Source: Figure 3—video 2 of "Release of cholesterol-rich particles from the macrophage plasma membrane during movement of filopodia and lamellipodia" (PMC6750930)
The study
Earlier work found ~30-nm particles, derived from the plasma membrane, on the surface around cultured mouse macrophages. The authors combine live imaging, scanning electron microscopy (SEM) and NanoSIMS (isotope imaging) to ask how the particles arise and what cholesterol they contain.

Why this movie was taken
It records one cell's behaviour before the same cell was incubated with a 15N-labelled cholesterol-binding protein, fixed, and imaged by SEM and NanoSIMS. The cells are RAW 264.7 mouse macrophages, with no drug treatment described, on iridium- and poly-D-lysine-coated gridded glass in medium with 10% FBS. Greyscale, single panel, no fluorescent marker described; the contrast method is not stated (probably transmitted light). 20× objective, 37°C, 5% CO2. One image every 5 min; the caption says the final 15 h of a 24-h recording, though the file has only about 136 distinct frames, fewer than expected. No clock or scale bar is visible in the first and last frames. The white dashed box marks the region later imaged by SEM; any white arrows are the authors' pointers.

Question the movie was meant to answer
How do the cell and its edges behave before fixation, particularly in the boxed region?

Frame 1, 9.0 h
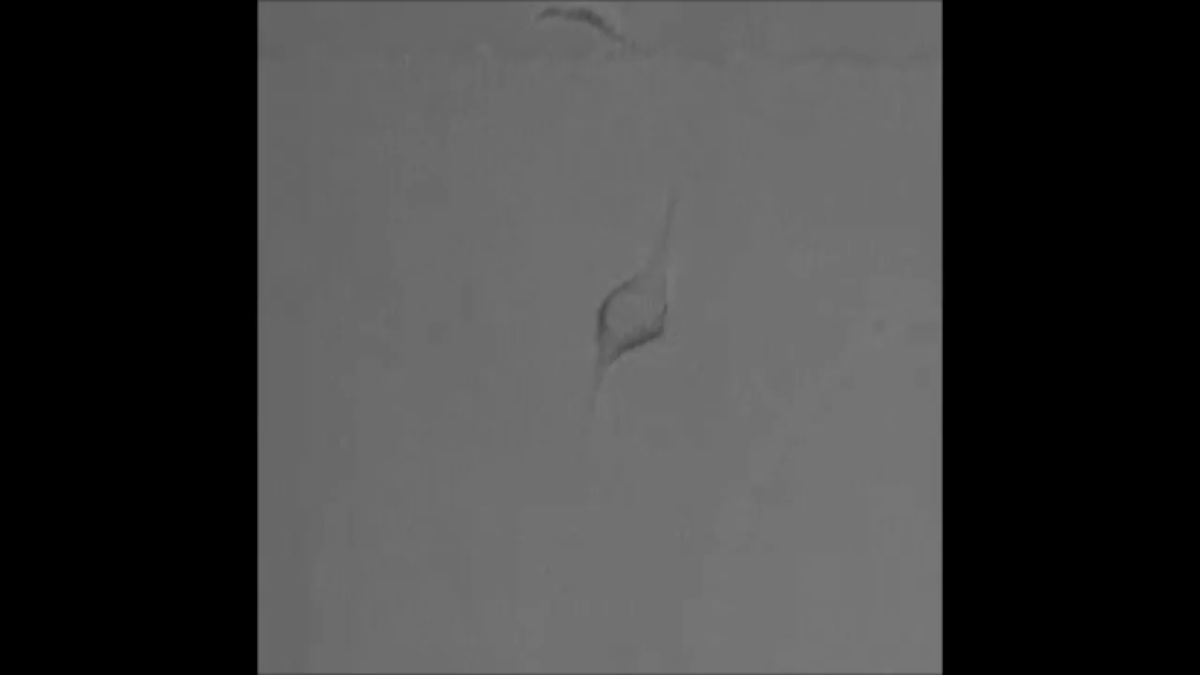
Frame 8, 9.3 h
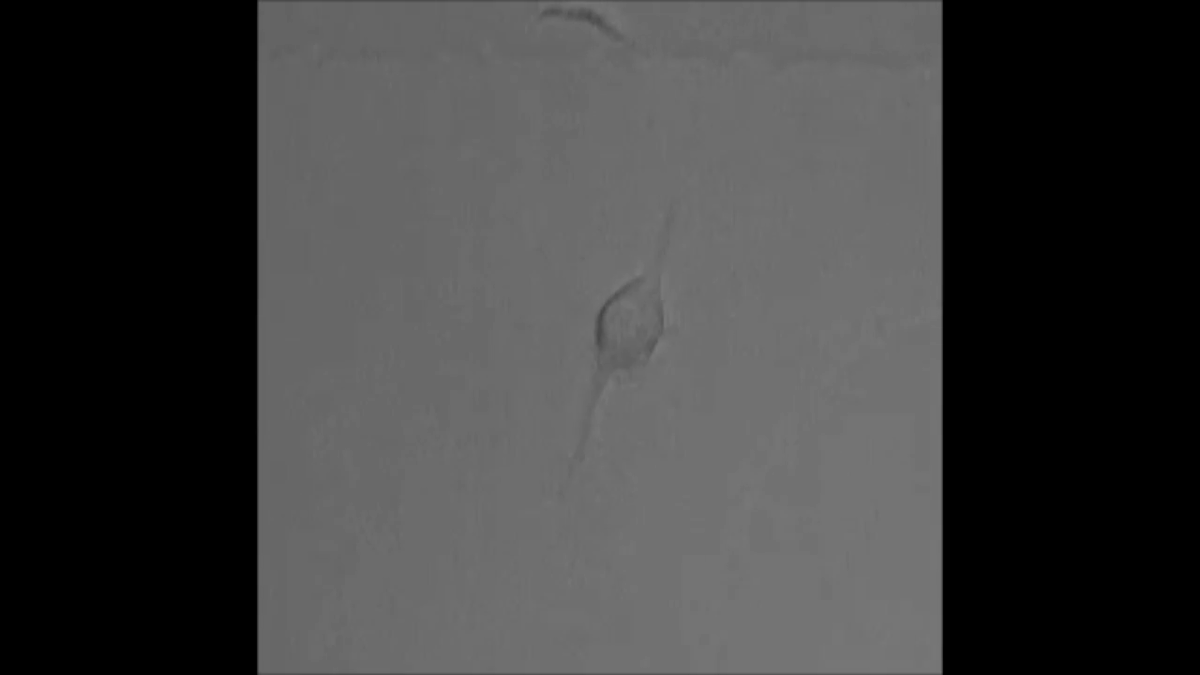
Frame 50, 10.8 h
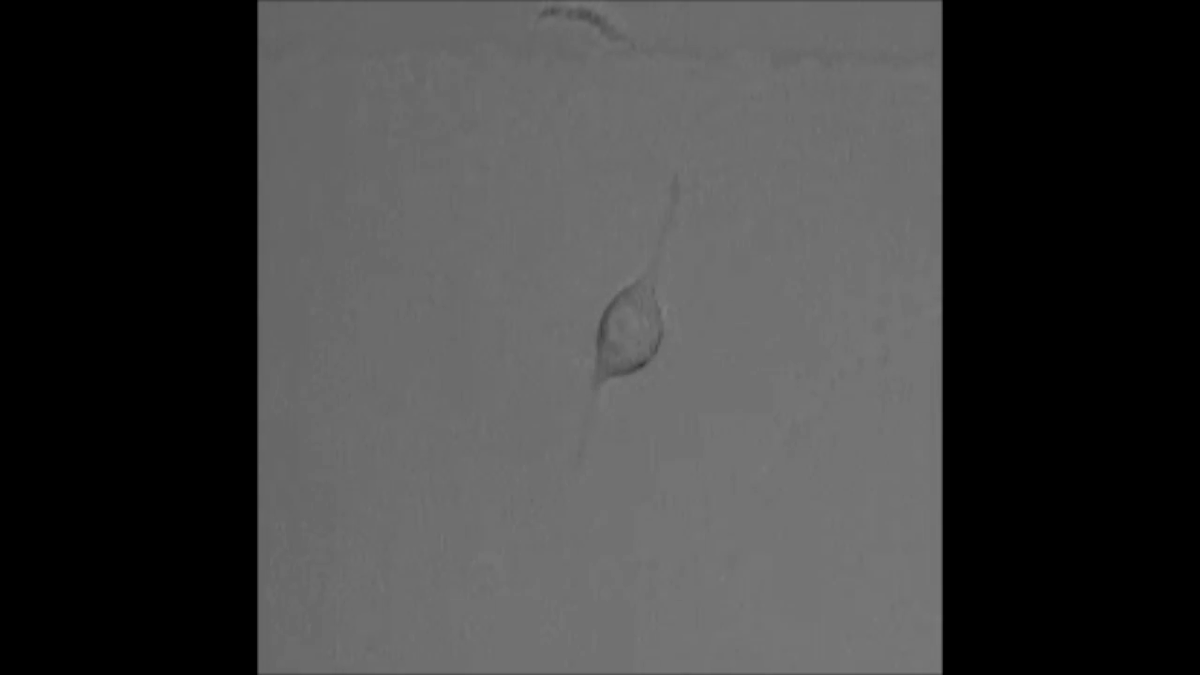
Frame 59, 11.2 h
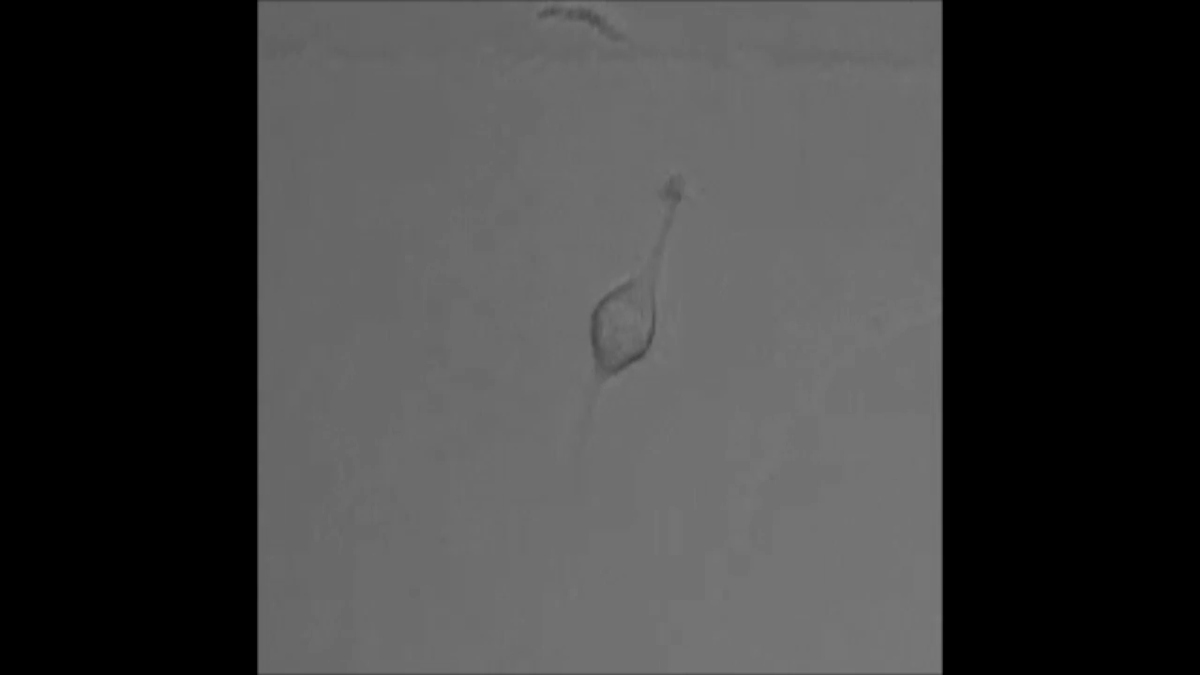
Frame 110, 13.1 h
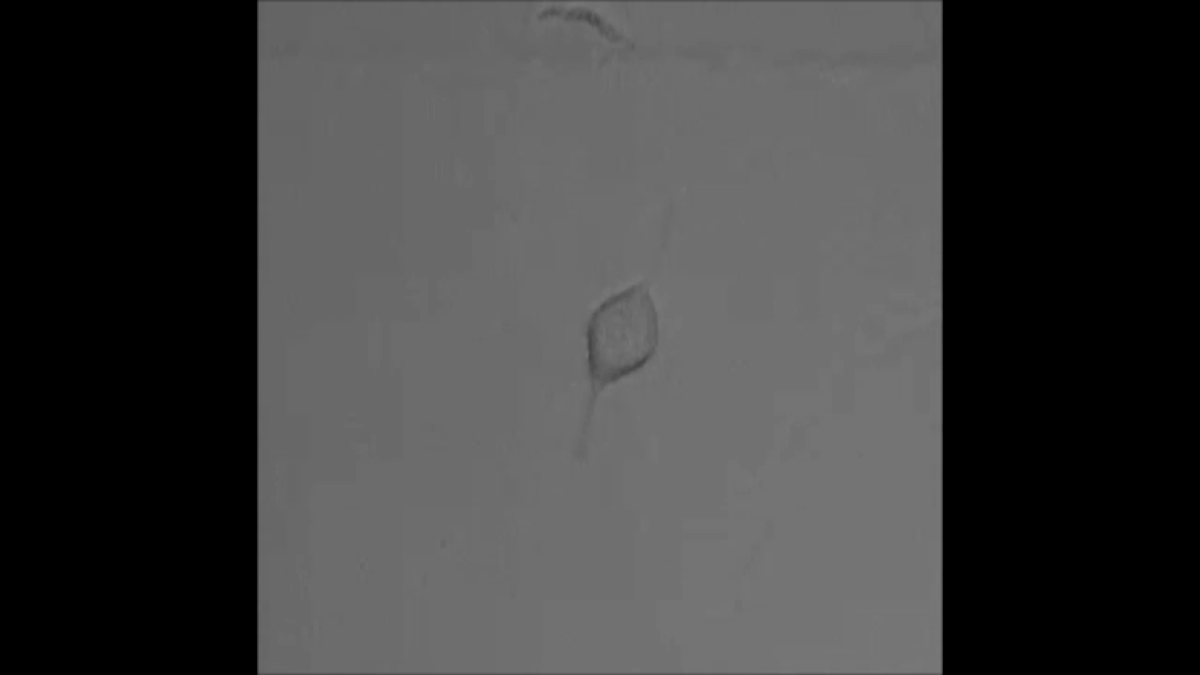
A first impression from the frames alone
The daughter's processes reuse the mother's process track. Seen: the mother's grid-line process fades by 13.1 h, the cell rounds and divides, and the arrowed daughter then extends along nearly the same line at about 14.4, 16.3, 18.0, 19.1, 22.4, 23.7 and 24.0 h. Established: in some other cells, daughters re-spread along retraction fibres into the mother's footprint. Inference: membrane, integrins or matrix left on the coat may act as a memory of the path. Alternatives are an internal polarity axis that survives mitosis, or a local feature of the coated glass. The boxed ground would then carry deposits of different ages from two cell generations.

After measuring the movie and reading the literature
Daughter macrophages reach out along their mother's tracks
In the one division filmed here, both daughters of a cultured macrophage repeatedly pushed thin arms out along the lines their mother had used, and the paper's own image of one daughter after fixation shows a cholesterol-rich particle trail running on along that line, beyond where she was seen to reach.

The test that would show cause, removing the mother's remnants, cannot be run on these files, and a search for a residual fibre in this movie found none. What follows is a measured coincidence of place, with cause inferred.

A RAW 264.7 macrophage starts bipolar, with one long straight process up and one down. At about 13.2 h she withdraws them, rounds and divides. The first reader said the upper daughter re-extends along her mother's line. This holds for 2 of 2 daughters in 1 division: over 88 images, signal lies within 15 degrees of the mother's track in 73% (upper) and 81% (lower), against 0-7% at 60-120 degrees away. It is not exclusive. The opposite direction scores 41% and 60%, mostly the sister's body but including real lower-left processes of the upper daughter, and seen reach is only about half the mother's.

Here the division axis lies along the track, so an internal axis predicts the same picture. One division in Figure 10-video 1 separates them by eye: the mother cleaves roughly across her long axis, yet the daughters return to her upper and lower tracks. At the frame edge, a faint line persists about where another mother's process lay. This favours retraction fibres or remnants, on very few cells.

The behaviour is known in kind: other cells' daughters re-spread along retraction fibres into the mother's footprint (PMC7614879), and footprints can steer later movement (PMC8257581).

What may be new is in Figure 3. A narrow trail of ALO-D4-binding particles runs on beyond this daughter's process to the panel edge. Hand registration puts its visible end at row 161-179, 3-5 px from the mother's line, whose tip was at row 170-175; the daughter's tip and mid-trail fall 3-9 px to the left. Two cautions: the registration uses a process that already lies on the line, so direction is not independent evidence, only extent is; and the trail leaves the panel, so its true end is unknown. The daughter was seen only to row ~230-235. Farther out, 0 of 73 and 2 of 73 images exceed control. The simplest reading is that the outer trail is the mother's, about 10 h old. Unseen daughter filopodia, or growth after the last image, remain nearly as likely, and coordinates were read by eye. I put it at 0.45.

The passages found in the paper mention neither the division nor deposit age.

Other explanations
1) Internal polarity or division axis surviving mitosis, as sole cause (~20%). For: in the main movie division axis and track are nearly parallel, so they cannot be separated. Against: the single across-axis division in Figure 10-video 1. An interphase axis independent of the spindle is not excluded.
2) Coating anisotropy or a local glass feature (~10%). For: not testable with one cell; the track points to the grid line. Against: similar reuse, by eye, in another dish.
3) Avoidance of the sister alone (~5%). For: processes mostly point away from her. Against: the upper daughter also extends toward her from ~18.5 h.
4) Display artefact: unlikely for the main result (distinct images only, rotated controls low), but compression hides thin fibres.
For the particle trail, a rival almost as likely: daughter filopodia unseen at 20x, between 5-min images, or after the last image. Against: dark signal along rows 175-200 and 200-225 exceeds the 2% control level in 0 of 73 and 2 of 73 daughter images, while the mother averages -5.5 and -7.5. The daughter reaches rows 225-240 in 8 of 73.

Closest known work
Nearest, opened: PMC7614879 (passages). MCF10A; it reports and cites that daughters re-spread along retraction fibres to re-occupy the mother's footprint, lost when Ras severs the fibres. Same: reuse of the mother's adhesion geometry. Different: epithelial cells, early re-spreading, no imaging of deposits.
Opened: PMC8257581 (passages). MDCK cells leave long-lived footprints that steer their own later path, and conditioned substrate alters a second batch. Same: substrate memory. Different: division blocked, no macrophages or cholesterol particles.
Abstract only: PMC7521479, PMC4910015 (spindle orientation from adhesions or internal memory); PMC9091308 (vesicle-rich trails).
Opened: PMC6750930 (source): particle deposits, no division found.
Left as new: a macrophage instance lasting ~10 h, and a possible two-generation origin for one imaged trail.

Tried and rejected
Drift registration on the debris patch (unstable). Two daughter trackers failed and were replaced by a ring fit checked on a montage. A farthest-row detector gave 4 daughter hits at rows 165-219, but also 4 hits at rows 150-212 in each control strip, so it was rejected as noise-limited and replaced by band averages and images. Residual fibre after 13.4 h: not found. The kymograph is unusable in boxed frames. The mean gradient overlay for Figure 10-video 1 did not resolve processes well enough to measure reuse.

